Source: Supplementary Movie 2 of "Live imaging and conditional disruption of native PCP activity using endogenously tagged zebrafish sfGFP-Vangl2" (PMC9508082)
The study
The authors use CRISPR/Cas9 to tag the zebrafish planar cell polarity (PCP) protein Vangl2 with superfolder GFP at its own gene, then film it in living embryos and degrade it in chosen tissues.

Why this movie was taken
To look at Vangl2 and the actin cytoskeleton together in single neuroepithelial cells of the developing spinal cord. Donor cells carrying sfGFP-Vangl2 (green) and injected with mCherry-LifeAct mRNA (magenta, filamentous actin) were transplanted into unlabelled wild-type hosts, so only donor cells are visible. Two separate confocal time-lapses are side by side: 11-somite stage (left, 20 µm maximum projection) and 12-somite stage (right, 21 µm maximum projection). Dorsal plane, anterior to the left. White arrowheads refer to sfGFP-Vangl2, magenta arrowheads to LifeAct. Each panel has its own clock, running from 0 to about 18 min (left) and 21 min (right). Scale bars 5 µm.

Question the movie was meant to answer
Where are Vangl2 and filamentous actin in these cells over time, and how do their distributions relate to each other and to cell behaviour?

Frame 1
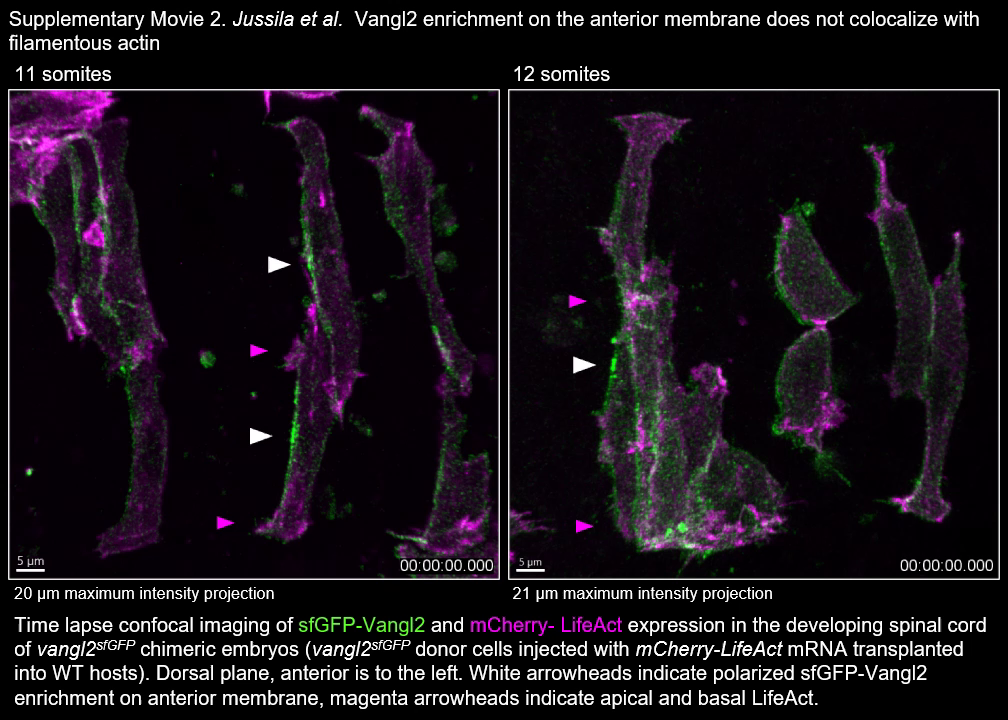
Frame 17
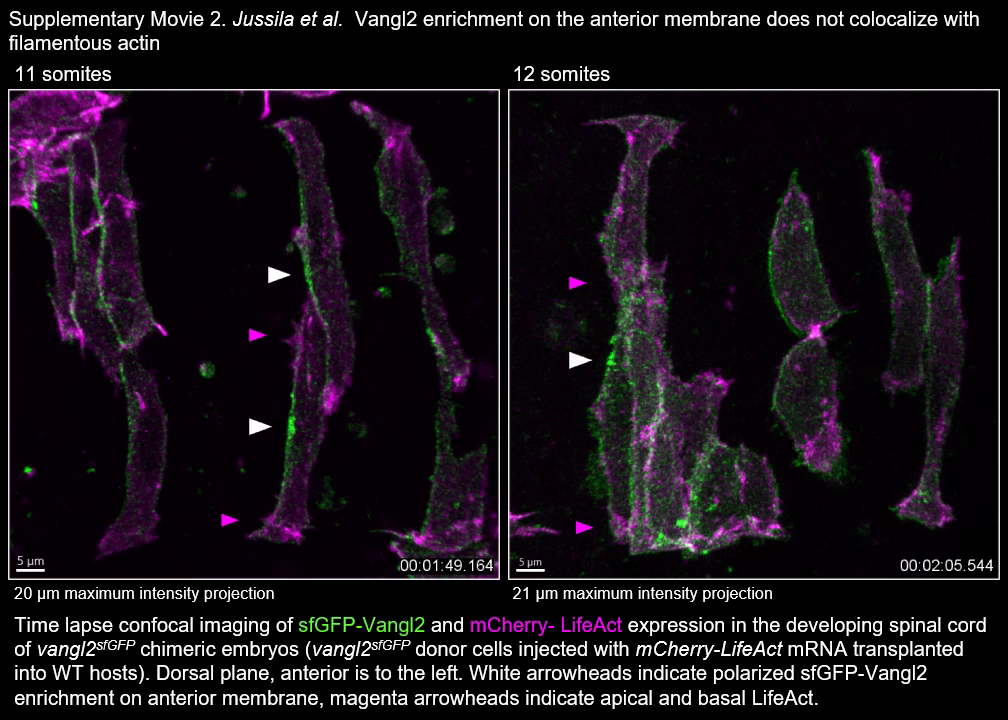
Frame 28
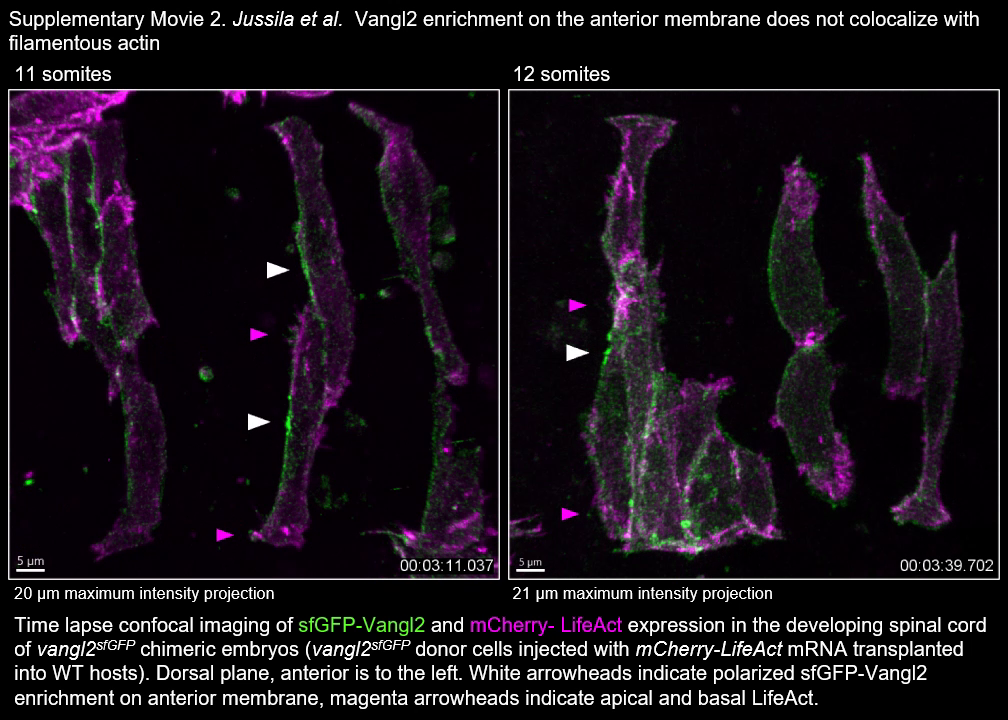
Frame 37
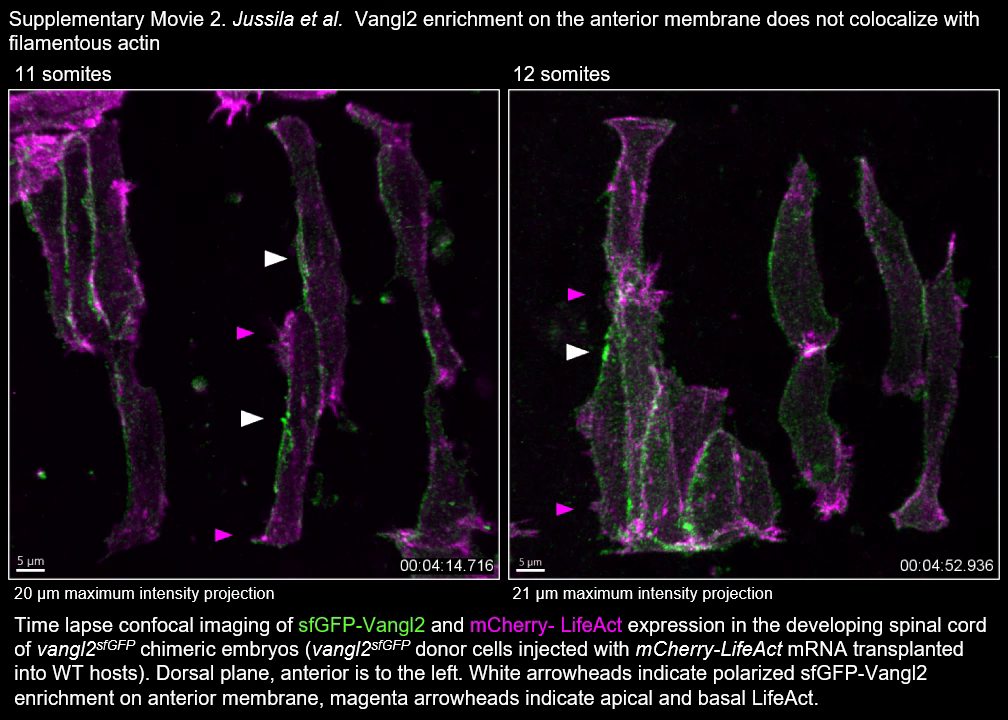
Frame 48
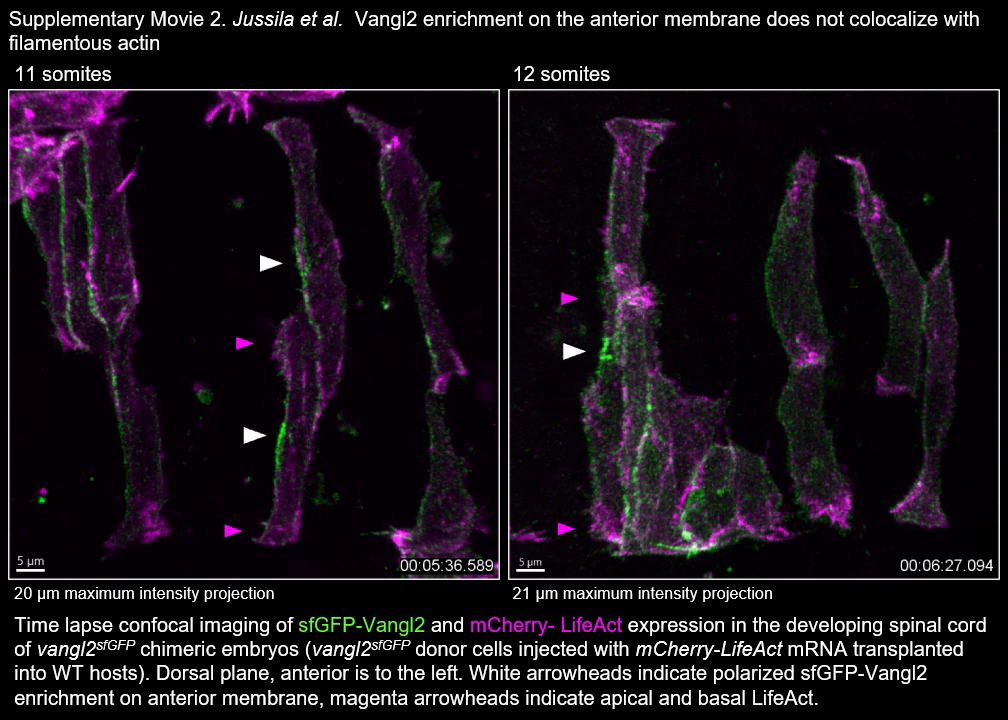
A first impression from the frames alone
Anterior Vangl2 bias present while the daughters are still rounded, then lost in one and kept weakly in the other. Seen: both rounded cells are brighter anteriorly at frame 1, with a bias of about twofold near frame 28 (notes). The bias weakens by frame 48, is not measurable in the daughter across the midline late in the movie, and persists weakly in its sister. Neighbouring cells dim much less. Inference: re-polarisation after division may come early and be unstable, and sisters may diverge because of different neighbours or unequal inheritance. Membrane tilt as the cell elongates is the main alternative.

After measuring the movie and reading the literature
Early Vangl2 bias fades in one sister cell
In one pair of probable sister cells in the zebrafish spinal cord, the polarity protein Vangl2 is brighter on the front edge soon after division, then looks more even in one sister but stays brighter in front in the other, although changing membrane angle may explain part of the loss.

First the limits. This is one pair of cells in a maximum projection, without a uniform membrane label, and their division was not filmed. Tests that could separate true repolarisation from geometry (3D edges, a membrane marker, more pairs) cannot be run. The one available tilt test came out partly against a purely biological reading: the upper cell's anterior edge widens from 5 to 7 pixels as its bias falls.

Two cells face each other across the midline, joined by a LifeAct-rich bridge that thins to a thread. They are very probably sisters. The authors write that reacquisition of Vangl2 polarity 'was not obvious immediately upon division (Supplementary Movie 2)'.

The movie contains 24 real time points. In the upper sister the anterior/posterior ratio is above 1 at 9 of 9 early time points and at only 1 of 7 late ones. Separate tracking gives medians of 1.75 at frames 28-55 and 1.16 at the end. LifeAct is level at frames 28-55 but anterior-biased earlier, so the first frames alone do not show a Vangl2-specific asymmetry. Green excess at the anterior edge falls fourfold from frame 28, while posterior excess is unchanged at the end.

The lower sister dips and recovers: 1.59, 1.26, 1.48, 1.69. Its bias is clear by eye at frames 127-140. Its very high early values partly reflect colour compression beside an actin ruffle. The sisters differ in the same direction at 7 of 7 late time points.

Three non-dividing cells were measured the same way. One strongly polarised cell stays near 2.8, showing that the measure detects a bias that can be seen and keeps it. The other two drift down, 1.25 to 1.04 and 1.49 to 1.26. The upper sister falls further, but not in a different direction. Edge sums also fall to frame 126 but rebound at 139 and 152. General dimming affects all cells.

The other movies stop minutes after cytokinesis. Projections of four new daughters give 0.93-1.27, but some single planes reach 1.3-1.5, so bias surviving mitosis is possible.

Seen: an early anterior bias in 2 of 2 sisters, and later divergence, in 1 of 1 pair. Untested: every cause, including instability, neighbours and inheritance. Figs 2 and 3 and Supplementary Fig. 3 show no division series. Eight literature searches found no report of early bias followed by loss in one sister; that is weak evidence of novelty. The useful product is a qualification of one sentence of the paper, with geometry still a serious alternative.

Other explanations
1) Tilt, depth or outline change of the upper cell's anterior membrane (about 40% as the main cause). For: edge widens 5 to 7 px; the cell moves and elongates; rows shrink to 31-40 in some late edge sums. Against: peak excess falls fourfold; late LifeAct is anteriorly higher (1.28) while green evens out, though LifeAct is not a membrane standard.
2) General dimming or bleaching compressing ratios (about 15% as the main cause). For: all green dims, and 2 of 3 interphase cells lose ratio. Against: the third stays near 2.8 and the lower sister does not fall.
3) The early bias is left over from before or during mitosis rather than rebuilt. Not excluded and compatible with any of the above. For: single planes of a mitotic cell (1.32-1.48) and a new daughter (1.39-1.47) in Movies 4 and 3. Against: projections of four new daughters give 0.93-1.27; the authors report loss on rounding.
4) Colour compression beside magenta ruffles: explains part of the lower cell's early high values, not the upper cell's trend.

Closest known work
PMC9508082 (opened; nearest): same movie and probably same cells; says polarity is lost in mitosis and reacquisition is not obvious immediately. It also cites an earlier zebrafish study (its ref. 16, not opened) where exogenous Prickle-GFP asymmetry is lost at division and returns as daughters reintegrate. Left as new: an early measurable anterior bias in 2 of 2 sisters, and late divergence between them, in one pair.
PMC2791883 (opened in passages): review of the midline-crossing division, with one staying and one crossing daughter; same geometry, no Vangl2 time course.
PMC6115189 (opened): PCP protein dynamics in Xenopus neural plate; the division terms hit only a reference.
PMC4467192, PMC7857726: seen in search results only, not opened.

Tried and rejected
Top-4-pixel edge measure: noise-biased, gave smaller changes; replaced by averaged profiles. Threshold 36 in a check mis-segmented and stopped the script before the last block. A check failed because hole-filling filled the panel frame; fixed in a check. Fixed-window neighbour superseded by the tracked version. Sector and row measures both failed on the lower 11-somite daughter in Movie 4 (impossible 0.2-0.5), so it is not used. Green/LifeAct normalisation is unstable beside ruffles. Single planes and projections disagree in Movies 3 and 4, so zero bias at cytokinesis is not claimed. The Spearman test (upper rho -0.74, lower 0.00) treats serial time points as independent and is descriptive only.

